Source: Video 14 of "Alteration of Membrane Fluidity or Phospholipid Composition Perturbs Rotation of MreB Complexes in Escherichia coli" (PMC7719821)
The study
The authors film the bacterial actin MreB, part of the Rod complex that builds peptidoglycan, in live Escherichia coli whose membrane lipids have been altered, and measure its motion.

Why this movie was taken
FabB is an essential enzyme for unsaturated fatty acid synthesis, and was depleted to change membrane fluidity. The strain (probably RU1822) lacks chromosomal fabB and carries fabB on an arabinose-controlled plasmid; here it was probably grown without arabinose (–FabB). A companion movie shows cells grown with arabinose. Green is MreB-msfGFP (sandwich fusion). Single fluorescence panel, cells on an M9 agarose pad. 21 frames; the printed counter runs from 0 to 60, presumably seconds, so about 3 s per frame. No scale bar is seen in the frames supplied.

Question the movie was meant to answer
How is MreB distributed in the cell under this condition, and what movement, if any, does it show over time?

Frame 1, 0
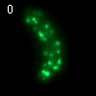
MreB, the bacterial actin, polymerises into short filaments that bind the inner face of the cytoplasmic membrane, where they help position the Rod complex: RodZ, MreC/D, and the RodA–PBP2 pair that builds new peptidoglycan in the side wall. In normally growing E. coli, wall synthesis itself drives these filaments around the cell's circumference at tens of nanometres per second, so a minute should carry an active filament a good part of the way around. Depleting FabB starves the cell of unsaturated acyl chains, which should make the membrane stiffer and perhaps patchy. The movie tests whether MreB can still assemble, stay bound and travel on such a membrane.

At the start, this cell still holds MreB in assemblies: about fifteen separate foci and short patches stand out over a weaker haze, which is probably unassembled or out-of-focus protein. MreB has therefore not dispersed into the cytoplasm. Many foci lie along the cell's edges, as expected for membrane-bound filaments, and others probably sit on the membrane facing the camera. The amounts are uneven, with the largest cluster near one end. The cell is bent, which may reflect disturbed wall growth, although two cells end to end cannot be excluded. One frame cannot show motion.

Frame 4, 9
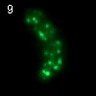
MreB assemblies hold their positions over these nine seconds. Every prominent focus can still be recognised, the large cluster near one end and the elongated patch on the inner bend keep their outlines, and neighbours keep their spacing. The slight displacement is shared by the whole cell, so it is drift rather than filament travel.

If the cell is about 1 µm wide, a filament moving at 20 nm/s would have covered roughly 180 nm, close to the width of a focus, so foci facing the camera should have shifted visibly across the cell; they have not. Foci at the edges say less so soon, because there circumferential travel runs mostly toward or away from the viewer and nine seconds would barely change how they look. The overall dimming, about a fifth of the signal, is probably bleaching, not disassembly.

MreB therefore appears to stay assembled while its circumferential motion is stalled or very slow, perhaps because wall synthesis no longer drives it or because the filaments are trapped in stiffened membrane. Nine seconds cannot exclude slow movement.

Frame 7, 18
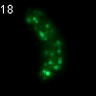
MreB stays assembled and parked through a second nine seconds. The paired foci near one end, the elongated patch on the inner bend and the row along the outer edge all keep their spacing, apart from a slight shift shared by the whole cell. At 20 nm/s, a filament would by now have travelled about 360 nm since the start, roughly a third of a 1 µm cell width. Motion relative to neighbours is far smaller, so any remaining travel is probably only a few nanometres per second.

The foci and the surrounding haze fade together. Net disassembly would be expected to feed the haze, so this favours bleaching, although balanced subunit exchange would be invisible here.

The foci also show no clear wandering, suggesting they are held in place as well as unpowered. Trapping in stiffened membrane could do this, but so could attachment to stalled Rod complexes: in other work, inhibiting PBP2 also immobilises MreB.

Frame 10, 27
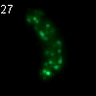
MreB remains assembled and immobile, with no visible restart of filament travel by 27 seconds. Even a slow active filament, at 20 nm/s, would have covered about 540 nm since the start, roughly half the assumed cell width. Yet the foci facing the camera have not crossed toward an edge, and the outer-edge row has not been replaced by filaments arriving from elsewhere. The small displacement is again shared by the whole cell.

The arrest now looks cell-wide: single foci, pairs and elongated patches are all parked, near both ends and along the middle. That suggests a general loss of drive, such as stalled Rod synthesis, or stiffening of most of the membrane, rather than trapping at one site. A broader loss of cell energy or viability could look the same; the companion cells given arabinose would help control for mounting and imaging effects. The faintest spots fade toward background, consistent with continued bleaching.

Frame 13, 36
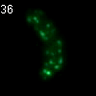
MreB stays assembled and stationary, with no sign of renewed travel by 36 seconds. At 20 nm/s, a filament facing the camera would by now have moved about 720 nm around a 1 µm-wide cell, enough to carry it from the midline almost to the edge. Instead the mid-cell foci sit where they were relative to the outer-edge row, and the paired foci near both ends keep their spacing.

No clear new focus has appeared in the gaps between the old ones. MreB is therefore not visibly building assemblies at fresh sites, nor are filaments arriving from the far side of the cell. A steady cell with moving filaments would show such arrivals, so their absence supports the arrest independently of tracking individual foci. Small changes in the outlines of the faintest mid-cell foci are within frame-to-frame noise as the signal bleaches. The pattern still cannot separate stalled synthesis from trapping in stiff membrane.

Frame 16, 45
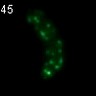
MreB is still assembled and parked at 45 seconds. At 20 nm/s, a filament facing the camera would by now have travelled about 900 nm, past the quarter-turn that separates the midline of a 1 µm-wide cell from its edge. Instead the mid-cell foci and the outer-edge row keep their spacing, and the elongated patch on the inner bend keeps its tilt.

The lack of wandering is informative too. Over these nine seconds, neighbouring foci shift relative to one another by perhaps a few tens of nanometres at most, whereas single membrane proteins in *E. coli*, diffusing at roughly 0.1–0.4 µm²/s (PMC4276291), would spread over a micrometre or more. Large filaments diffuse more slowly, but this stillness suggests that MreB is anchored, either in gel-like membrane or through Rod complexes held at the wall.

The haze is now fading at least as fast as the foci, so most foci stand out from it as clearly as before. Filaments that were shedding subunits should have fed the haze, so bleaching remains the simplest cause, though slow loss of the faintest assemblies cannot be excluded.

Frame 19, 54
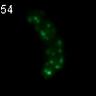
MreB remains assembled and parked at 54 seconds, extending the arrest without visible change. At 20 nm/s a filament would have gone about a third of the way around a 1 µm-wide cell since the start, yet the paired foci near both ends, the inner-bend patch and the outer-edge row keep their spacing.

The empty regions persist too: the stretch of inner bend below the elongated patch has gained no clear focus. In *Bacillus*, MreB associates with fluid membrane (PMC7360373), and in other *E. coli* work, severe loss of unsaturated lipids separates the membrane into gel and fluid domains, yet MreB there stayed membrane-bound and filamentous, whereas low fluidity dismantled it in *Bacillus* (PMC8886542). The lasting foci here fit that *E. coli* result. MreB could be confined to fluid remnants, but without a lipid marker that is a guess, and filaments that stopped at random would leave gaps as well.

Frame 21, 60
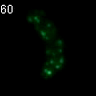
MreB ends the minute still assembled and parked: over the last six seconds the paired foci, the inner-bend patch and the outer-edge row move only by a slight shift shared by the whole cell. At 20 nm/s a filament would have gone about 1.2 µm since the start, more than a third of the way around a 1 µm-wide cell. The mid-cell foci can still be picked out; the faintest patches, one across the cell from the inner-bend patch and those at the tip of that half, are nearly lost, most simply through bleaching.

So, in this probably FabB-depleted cell, MreB is unevenly distributed in discrete assemblies and shows no detectable circumferential travel. Assembly therefore appears separable from movement, as would be expected if wall synthesis supplies the drive. Lipid imbalance could stall the Rod enzymes, limit lipid II supply, or immobilise the membrane itself. The foci could also be inactive aggregates, since their filament structure is unresolved. Distinguishing these needs measures of synthesis and lipid mobility, and linking the arrest to FabB needs the arabinose control.

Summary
MreB filaments bind the inner membrane and help position the Rod complex. In normally growing *E. coli*, wall synthesis by that complex drives the filaments around the circumference. This movie asks what happens when the membrane is probably short of unsaturated lipids.

At clock 0 MreB sits in about fifteen foci and patches over a weaker haze, so it still assembles, and the foci along the edges suggest it is still membrane-bound. From 0 to 60 the same assemblies persist with the same spacing. The whole cell drifts slowly and steadily, but the foci barely move relative to one another. No prominent focus crosses the cell, and no new one fills the gaps. Most foci fade to about 30–45% of their starting brightness and the haze to about a quarter. Haze that falls at least as fast as the foci gives no sign of filaments shedding subunits into it, so bleaching is the simplest cause. By 60 only the faintest patches are nearly lost.

Assembly therefore persists without detectable travel or wandering. Other work also found *E. coli* MreB still membrane-bound and filamentous after loss of unsaturated lipids (PMC8886542). Stalled Rod synthesis, immobile membrane, inactive aggregates or general loss of viability could each explain the arrest.

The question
MreB is distributed unevenly, as discrete foci and short patches along the edges, across the cell body and near both ends, with the largest cluster near one end. It shows no directed movement. Across the minute, neighbours keep their spacing to within roughly 50 nm, if the cell is 1 µm wide. That limits travel to about 1 nm/s, against roughly 17 nm/s for moving MreB filaments in normal *E. coli* (PMC7089770).

In a sister movie with the same timing, probably the arabinose-grown companion, MreB foci rearrange within tens of seconds, and one bright focus crosses about a third of the cell's width in the minute. Imaging of this kind can therefore reveal travel, and its absence here is real.

For this cell, the movie answers clearly on distribution and movement at this resolution. It answers only partly for the condition: one cell is shown per movie, and which movie had arabinose is inferred.

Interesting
1. MreB foci lie close to both cell ends, including faint ones at 0 and 18. In other work, anionic lipids keep assembled MreB off the poles, so altered lipids may weaken that exclusion. MreB also gathers at poles in stationary-phase *E. coli* (PMC5876373), so arrested growth is an alternative. Confidence is low to moderate, since the ends are not outlined. A membrane dye and cardiolipin or phosphatidylglycerol measurements would test it.

2. The inner-bend patch is about twice as long as wide and lies within about 10° of the cell's long axis, whereas MreB filaments normally run around the circumference. One outer-edge patch leans the same way, more weakly. The inner-bend patch contains a brighter and a dimmer spot, so neighbouring assemblies blurred together are likely; misoriented filaments or aggregates remain possible. The elongation is clear, its meaning uncertain. Polarised fluorescence or super-resolution imaging would separate these.

3. MreB forms a row on the outer edge of the bend while part of the inner bend stays empty. MreB usually favours inward-curved wall (PMC5876373), so parked filaments may be unable to re-sort. Confidence is low, because this may be two cells: the haze thins between the halves, although its width does not narrow there. Membrane staining, then bending cells with and without arabinose, would test it.

